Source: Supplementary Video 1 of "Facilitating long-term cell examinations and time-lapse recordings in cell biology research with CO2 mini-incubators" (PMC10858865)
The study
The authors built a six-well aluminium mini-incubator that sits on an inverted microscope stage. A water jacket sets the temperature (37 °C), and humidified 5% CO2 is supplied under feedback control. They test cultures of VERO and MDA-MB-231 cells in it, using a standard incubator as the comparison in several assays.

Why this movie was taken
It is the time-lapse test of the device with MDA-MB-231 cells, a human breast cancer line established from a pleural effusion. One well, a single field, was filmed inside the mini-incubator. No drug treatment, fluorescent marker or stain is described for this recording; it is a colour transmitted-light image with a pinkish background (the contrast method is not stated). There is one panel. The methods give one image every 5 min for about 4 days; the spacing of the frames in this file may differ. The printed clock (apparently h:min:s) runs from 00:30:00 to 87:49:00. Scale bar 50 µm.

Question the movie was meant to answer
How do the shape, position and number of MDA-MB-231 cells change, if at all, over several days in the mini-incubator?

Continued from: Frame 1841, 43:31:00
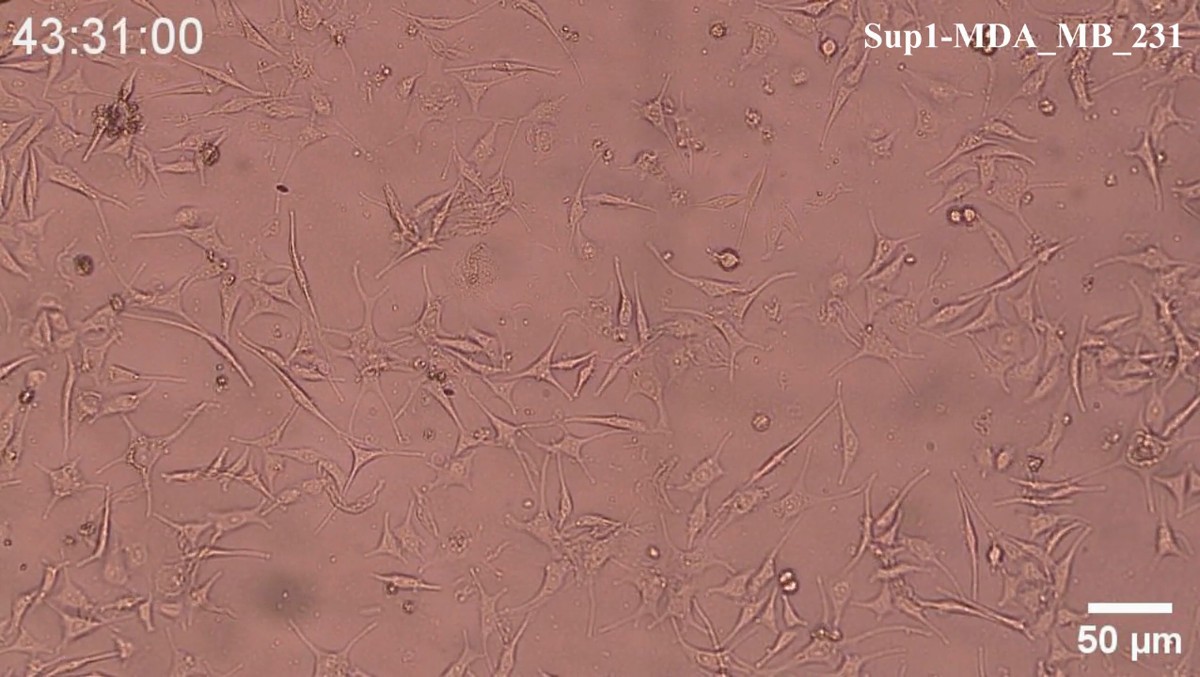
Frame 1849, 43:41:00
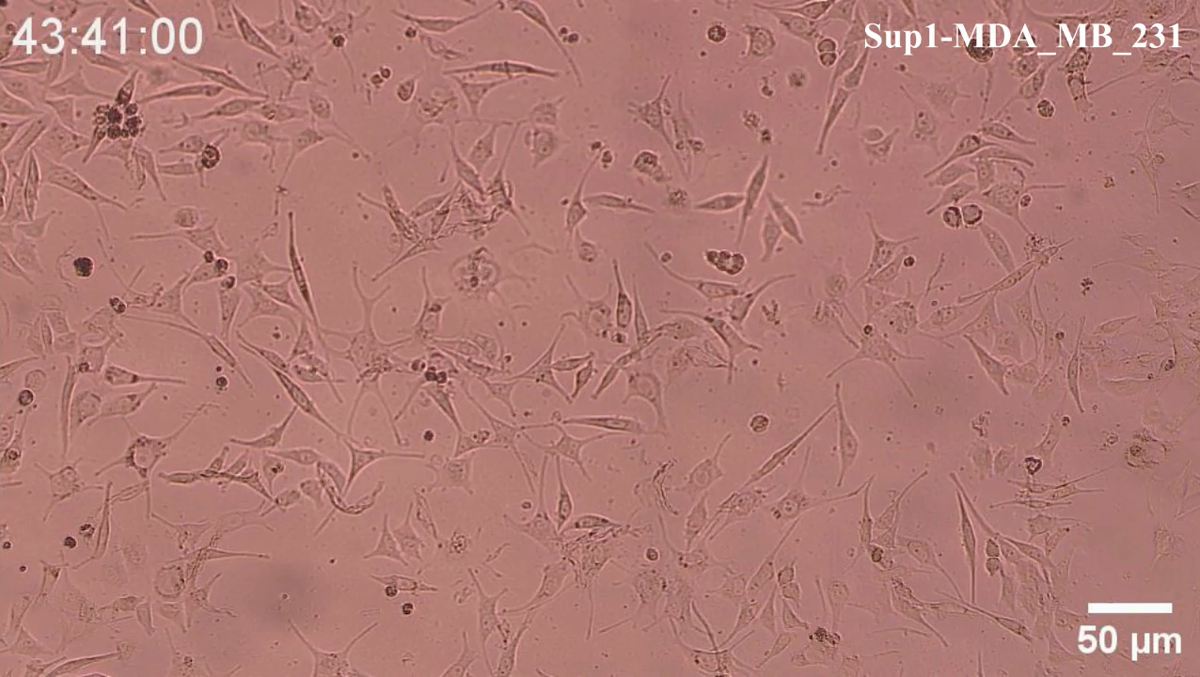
The MDA-MB-231 cells are essentially in the same state as ten minutes ago: the left-hand spindles, tailed cell and branched cells keep their processes and contacts. Adhesions and cytoskeleton therefore hold these shapes over minutes, while spreading and migration take hours. A focus and lighting shift darkens the round bodies and fades many right-hand cells, so neither should be read as death or detachment.

Division is the likeliest real change. The mid-field cell that had rounded with thin tails now looks lobed, as though two or more bodies touch. Cytokinesis can fit within ten minutes, so it has probably begun furrowing, although the new focus may simply reveal lobes already there. The rounded pair at upper right stays together, its daughters not yet re-spread.

The upper-left dark clump now resolves into separate small spheres beside intact processes, further supporting inert bodies resting on or among living cells.

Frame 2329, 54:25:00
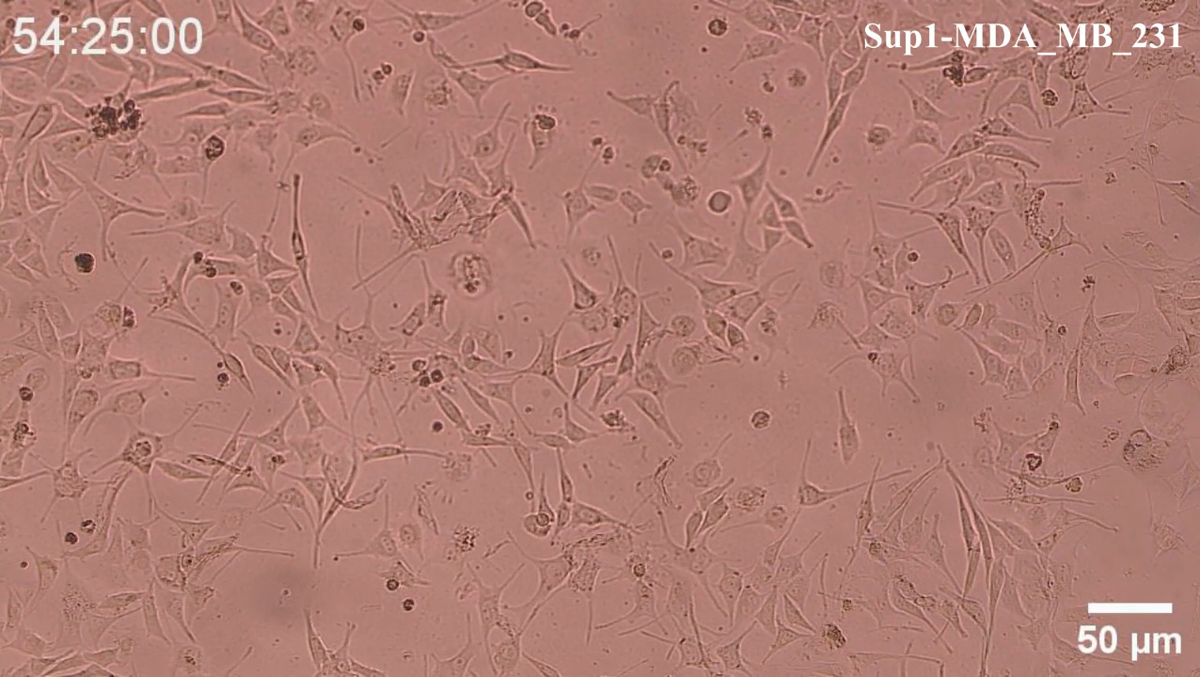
The MDA-MB-231 cells go on dividing out of step, and each round of division and re-spreading packs more cells into the same area. The lobed mid-field cell from 43:41 has given way to angular, flattened cells, which supports cytokinesis, and the bright upper-right pair has also re-spread. At left, three neighbours divide in turn. One rounds by 48:21, is a pair by 48:59 and is flattening by 49:17. The cell touching it rounds by 51:09, is a pair by 51:37 and is two angular cells by 52:43. The branched cell above then rounds by 53:11, is a pair by 53:39 and is two spread cells by 54:25. Nearer mid-field, another pair at 52:33 is tapered cells by 54:25. Daughters thus rebuild adhesions, probably through integrins, in about an hour.

Non-dividing cells remodel more slowly. A spindle beneath the dark clump broadens into a branched cell with long arms, consistent with competing protrusions, while the tall left-hand spindle barely moves.

The broad granular cell left of centre has narrowed towards an oval with clumped dark granules. It lacks the sharp, refractile rim of its dividing neighbours, so slow retraction under stress fits better than mitotic rounding.

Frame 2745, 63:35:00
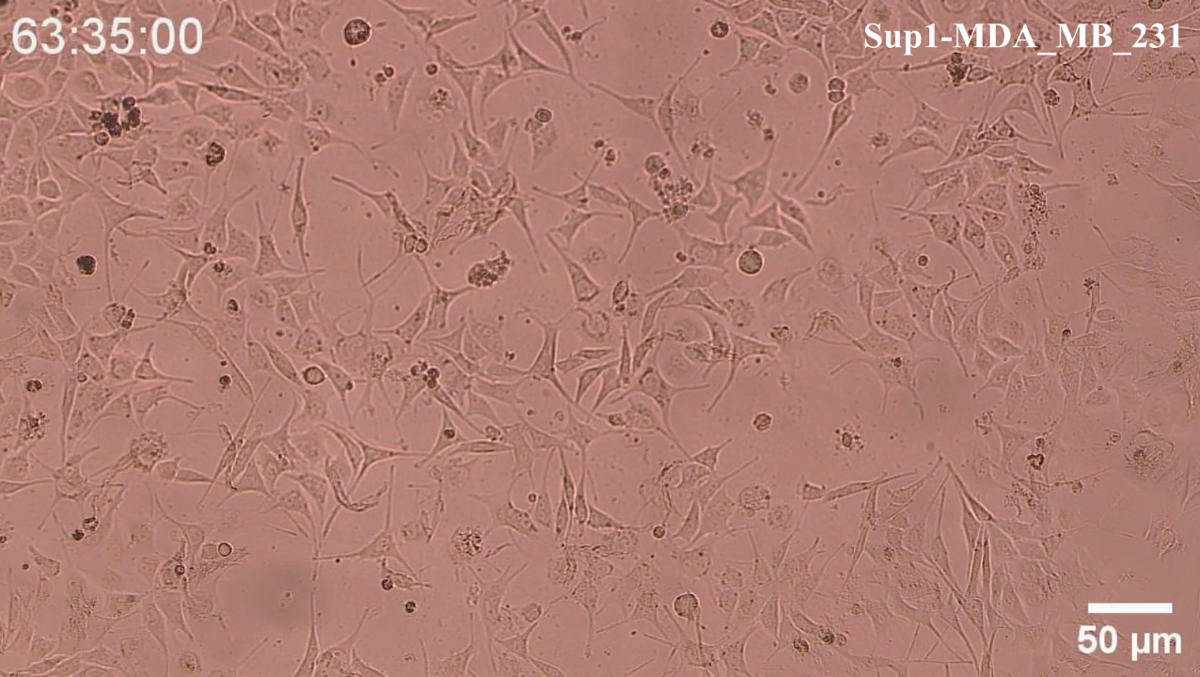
The MDA-MB-231 culture is still gaining cells, but one unusually large cell has probably died. The broad granular cell left of centre stays a soft-edged, granular oval from 54:25 until 60:39. It then changes quickly: by 60:57 it contracts into a sharp-rimmed, lemon-shaped body with spikes, by 62:11 it is a sphere carrying a cluster of small blebs, and by 63:07 it is a compact, knobbly, dark mass with no daughters. Contraction and blebbing over about two hours fit apoptosis. The sharply spherical stage lasts under an hour, so prolonged mitotic arrest isn't needed to explain it, although death during a brief mitosis can't be excluded.

Its neighbours cycle normally. A spindle below it rounds by 56:55, is a pair by 57:13 and is tapering by 57:51. Several left-hand cells divide between 55:39 and 58:19. Among the cells on the settled fibrous material, pairs form at 60:47 and 62:31, and a sphere at 63:17 is two bodies by 63:27.

The tall left-hand spindle shortens from its lower end, suggesting tail adhesions released while contractility pulled it in. At the upper-left edge, cells now lie side by side as polygons, probably from crowding rather than strong junctions.

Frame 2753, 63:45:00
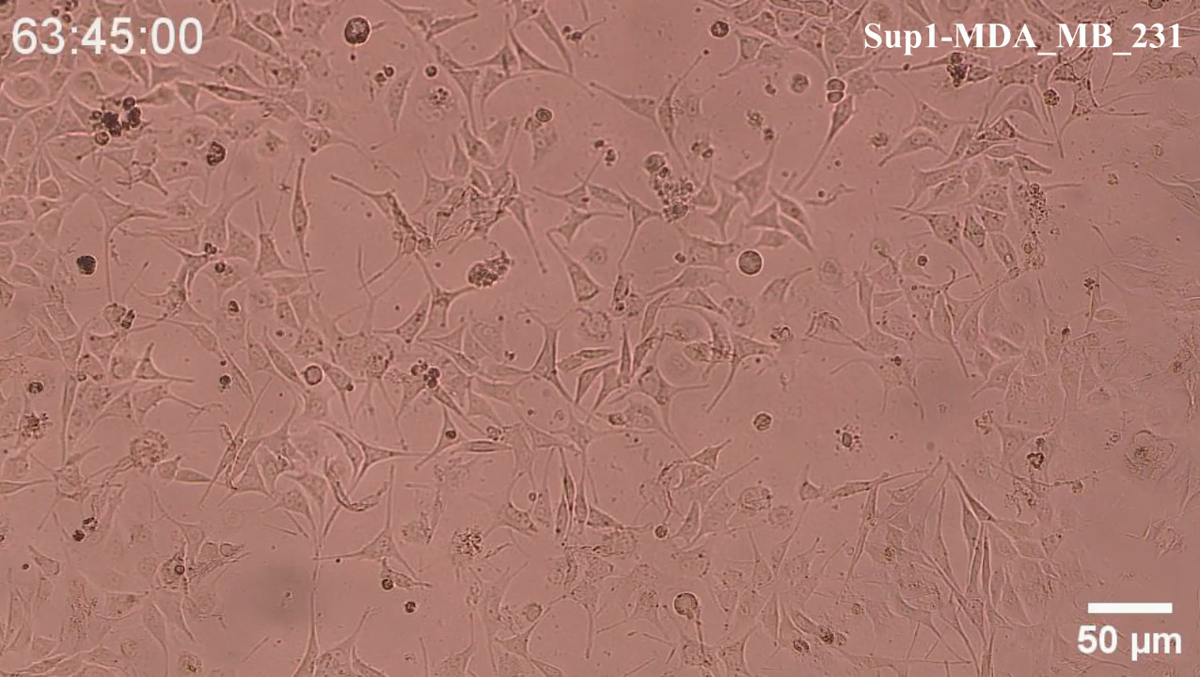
Most MDA-MB-231 cells hold still over these ten minutes, but one new pair of daughters is re-adhering. The small pair on the fibrous material, refractile and sharp at 63:35, has dimmed and flattened by 63:45, while a nearby sphere and the pair at upper right keep their dark rims. The change is therefore not just focus, and it shows how soon daughters can begin spreading after cytokinesis. The upper-right pair is still touching and rounded, and the large sphere near mid-field has not yet furrowed.

In the crowded right-hand group, spindles and polygonal cells keep the same contacts and thin processes, and the four-armed cell carrying a small dark body holds all its arms. Established adhesions, balanced against actomyosin tension, probably stabilise these shapes on this timescale, while spreading and crawling show only over hours. A slight shift in focus and lighting softens some outlines, so the fainter right-hand cells needn't be detaching or dying.

The knobbly mass left of centre neither re-spreads nor separates into daughters, which still favours death, though ten minutes adds little. The large granular cell at far right also remains spread and undivided.

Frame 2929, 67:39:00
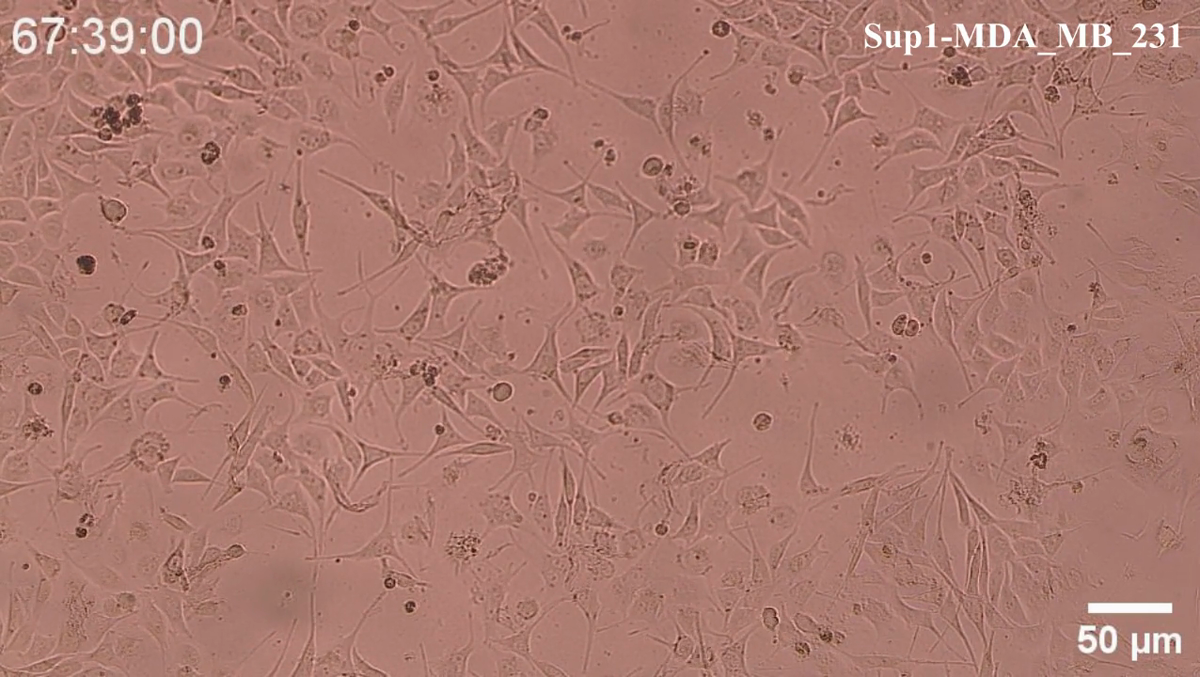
The MDA-MB-231 cells are in a busy run of divisions, and the right-hand group shows several complete cycles. The four-armed cell carrying the dark body keeps its arms until 65:09, is a sphere by 65:47 and a touching pair by 66:23, and has begun re-spreading by 67:01. The arms that looked so stable were therefore withdrawn in under 40 minutes. In other cells, CDK1-cyclin B1 triggers focal adhesion disassembly at mitotic entry by driving kindlin breakdown (PMC9106588), which probably applies here while the cortex stiffens. The dark body stays with this cell or its daughters, so it is probably attached debris.

The large round cell near mid-field is two cells by 64:23 and two flattening, tapered cells by 65:09. A neighbour rounds by 66:23 and is a pair by 67:39, when another bright pair appears above the former four-armed cell. The touching pair at upper right is two angular cells by 65:09. At upper left, a cell below the dark clump keeps a long arm until 67:19 and is rounded by 67:29.

Non-dividing cells still explore: one lower-right spindle sends a roughly 50 µm arm into open space. The knobbly mass stays inert, which still fits death.

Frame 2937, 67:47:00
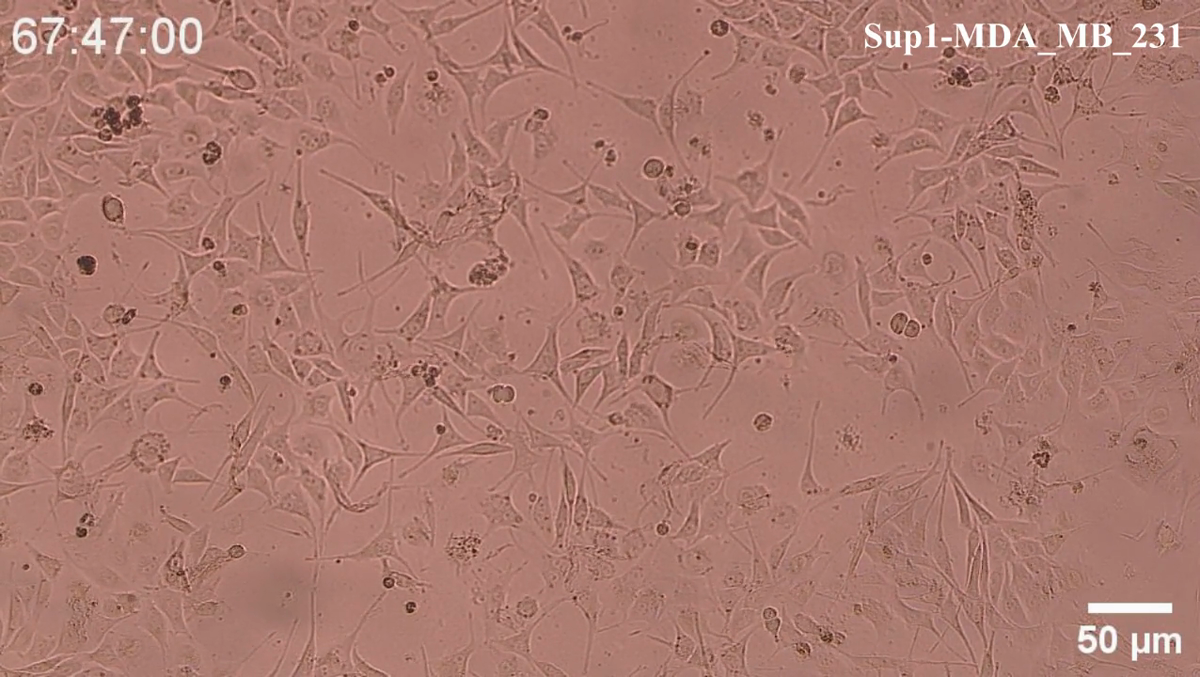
Several MDA-MB-231 cells are passing through the fast, final steps of mitosis, while the rest of the culture holds still. Just left of mid-field, a single sphere at 67:39 is two touching round bodies by 67:47, so its cleavage furrow ingressed within about eight minutes. This fits a RhoA-driven actomyosin ring contracting after the chromosomes separate. A small cell below and right of mid-field, already notched at 67:39, is now two distinct bodies, so it too is finishing cytokinesis. The round cell below the upper-left dark clump, still spread less than half an hour ago, has changed from nearly circular to distinctly oval but has no furrow. It is probably elongating before cytokinesis, although a simple shape change remains possible. Near the top left, a cell has gained a sharper, rounded outline, possibly entering mitosis.

The bright pair at the right remains together, its daughters not yet re-spread. Neighbouring spindles and branched cells keep their arms and contacts, showing how much faster cytokinesis is than their crawling or remodelling.

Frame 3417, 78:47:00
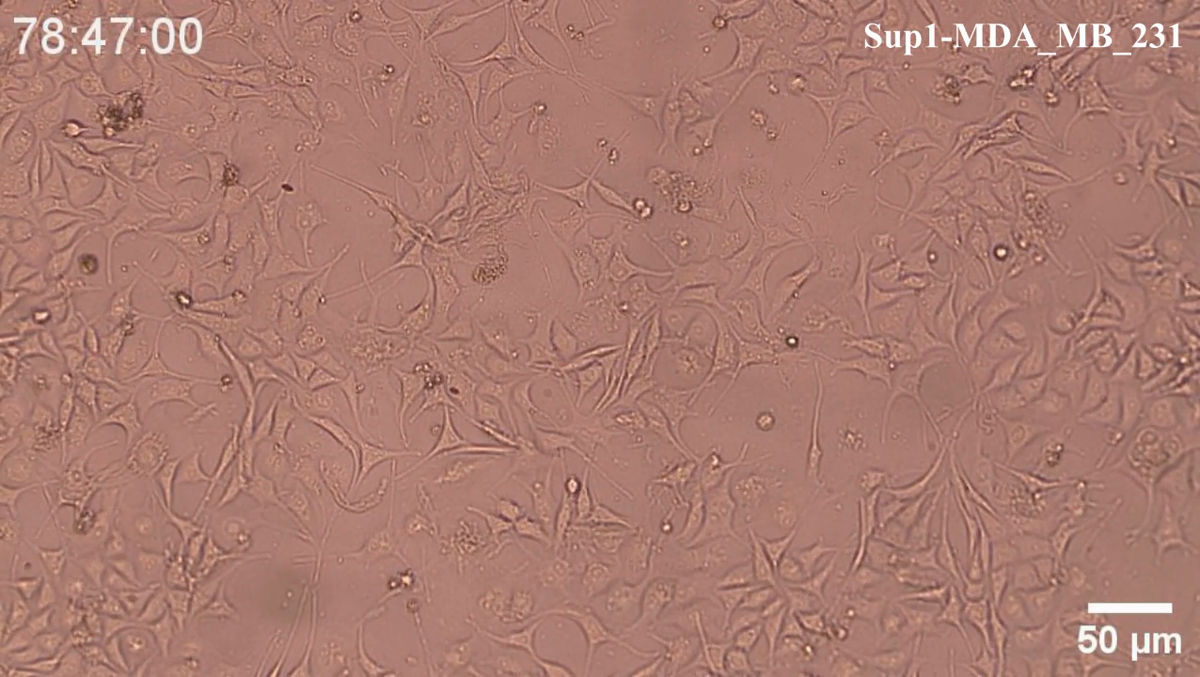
The MDA-MB-231 culture is still proliferating out of step, but its dead-cell load is also growing. The oval cell I thought was about to divide is two bright bodies by 68:13 and two spread cells by 68:41, so it divided. Two bright pairs at upper right near 70:05 have flattened by 70:43. At left, a run of neighbours follows: one is a pair by 72:43 and flat by 73:11, a second is a pair by 74:55, and two more round and divide between 75:23 and 76:19. Several spheres in the lower right at 75:13 are mostly gone by 78:47, fitting the same cycle of rounding and re-spreading.

Among them, an angular left-hand cell behaves differently. Spread until 71:39, it draws in by 72:07 and is a ragged body with a refractile core and surrounding fragments by 72:25. It stays that way for over six hours, shrinking further without daughters, which fits apoptosis far better than mitoses that finish within about an hour. The dark round body below the clump also turns ragged by 75:13, probably a dead cell breaking up.

Crowding continues at the sides, yet open gaps persist mid-field. A focus change exaggerates outlines on the right, so the apparent gain in cells there is partly optical.

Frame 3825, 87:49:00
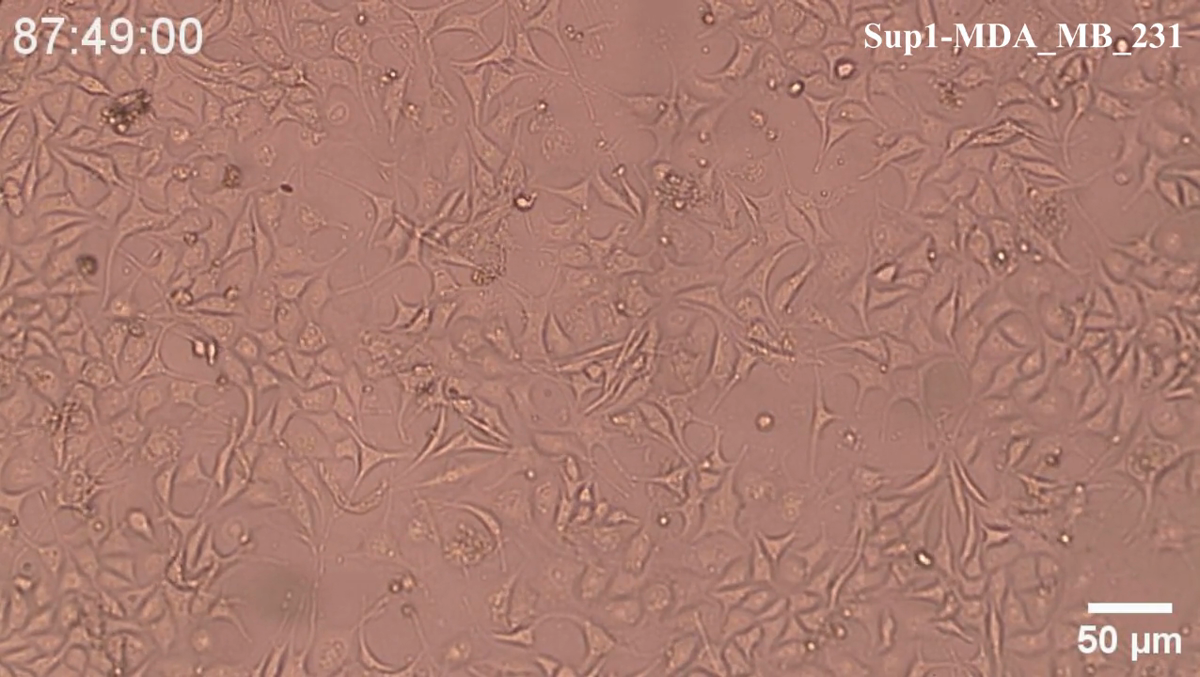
The MDA-MB-231 cells are still dividing at the end of the recording, so crowding at the sides hasn't yet stopped the cell cycle. At left, a bright touching pair at 80:21 is no longer rounded by 81:45. Four cells in one small upper-left patch then divide in succession: a sphere at 81:45 is a pair by 82:13 and flat by 83:09, the cell below it is a pair by 82:51, a third breaks from a lobed cluster at 83:19 into two spreading cells by 84:05, and a fourth stays a sphere from 83:09 until it furrows at 84:05 and has flattened by 84:51. Rounded phases of about an hour and rapid re-adhesion therefore persist after more than three days. A lobed pair at the left edge at 86:25 and angular, bright twins nearby at 87:49 are probably the latest daughters.

The shrunken left-hand cell turns pale and lobed and never re-spreads, strengthening the case for death. The round, unspread cell in the mid-right gap stays put, while the lone spindle beside it broadens into a triangle.

Over four days, delayed attachment gave way to sustained proliferation with scattered death. Gaps persist, so the culture isn't confluent, and sharper focus slightly inflates the final apparent density.

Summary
MDA-MB-231 cells have to grip the substrate before they can spread and crawl. They let go again briefly to divide. Here they began as separate rounded cells (00:30). By 03:32 many had paled and widened slightly, probably starting to flatten, but none was polarised. The first angular cells appeared around 05:14 to 07:06, and by 14:16 many were spindles or stars. This fits integrin adhesions supporting actin-driven protrusion, although neither is labelled.

Division began by 14:16 and continued, out of step, to the end. The cells timed most closely stayed round for about half an hour to an hour before furrowing (41:59 to 43:03; 83:09 to 84:05), and one furrow closed within about eight minutes (67:39 to 67:47). Daughters usually re-spread within about an hour, whereas non-dividing cells remodelled and crawled over hours.

Cells overlapped and touched freely by 43:31, and crowded side by side at the edges from 63:35. Some cells contracted, blebbed or broke up, probably dying (60:57 to 63:07; 72:07 onwards), and a few never spread. At 87:49 the culture was dense but still had gaps.

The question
The movie answers this partly. Shape is clear: round cells (00:30) become spindles and branched cells (17:04, 43:31), with more broad, polygonal cells later (63:45, 87:49). Position changes modestly, by extending, bending and local crawling, but migration speed wasn't measured. Number clearly rises, supported by many complete divisions. As a rough guide, the textured, cell-covered area grew from about 39% to 61% between 18:45 and 43:31, and from about 68% to 76% between 68:13 and 87:49, each within one focus setting. This is not a cell count; focus shifts, overlap and cells entering the field prevent a reliable growth rate. By the printed bar, rounded cells are only about 10 µm across, against 13 to 21 µm reported in suspension (PMC10786721), so lengths need caution. With one field, no viability marker and no standard-incubator control in the movie, it shows that the device permits attachment and sustained proliferation, not that it equals a standard incubator.

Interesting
1. Attachment lagged: no clear spreading until about five hours on the clock. In the same paper's VERO movie, many cells are already elongated by 01:18 to 02:54, so the lag probably reflects this cell line, its harvest or this run rather than the device in general. I am confident of the delay but not its cause. Compare spreading in pre-equilibrated medium, on fibronectin, and in a standard incubator, while logging temperature and pH.

2. One very large cell was dark and two-lobed at 17:04, had flattened to a faint granular patch by 29:23, contracted suddenly at 60:57, and became a sphere by 62:11 and a knobbly mass by 63:07, with no daughters. It may have been polyploid; I am fairly sure of death, but not of whether it had entered mitosis. Film H2B-GFP with a caspase reporter to separate death in interphase from death in mitosis.

3. Spindles dominated at 43:31, but crowded cells looked broader and more polygonal by 63:35 to 87:49. Crowding may limit elongation, or junctions may change. I am fairly unsure, because focus varies. Measure cell shape at several plating densities, with E-cadherin and vimentin staining.

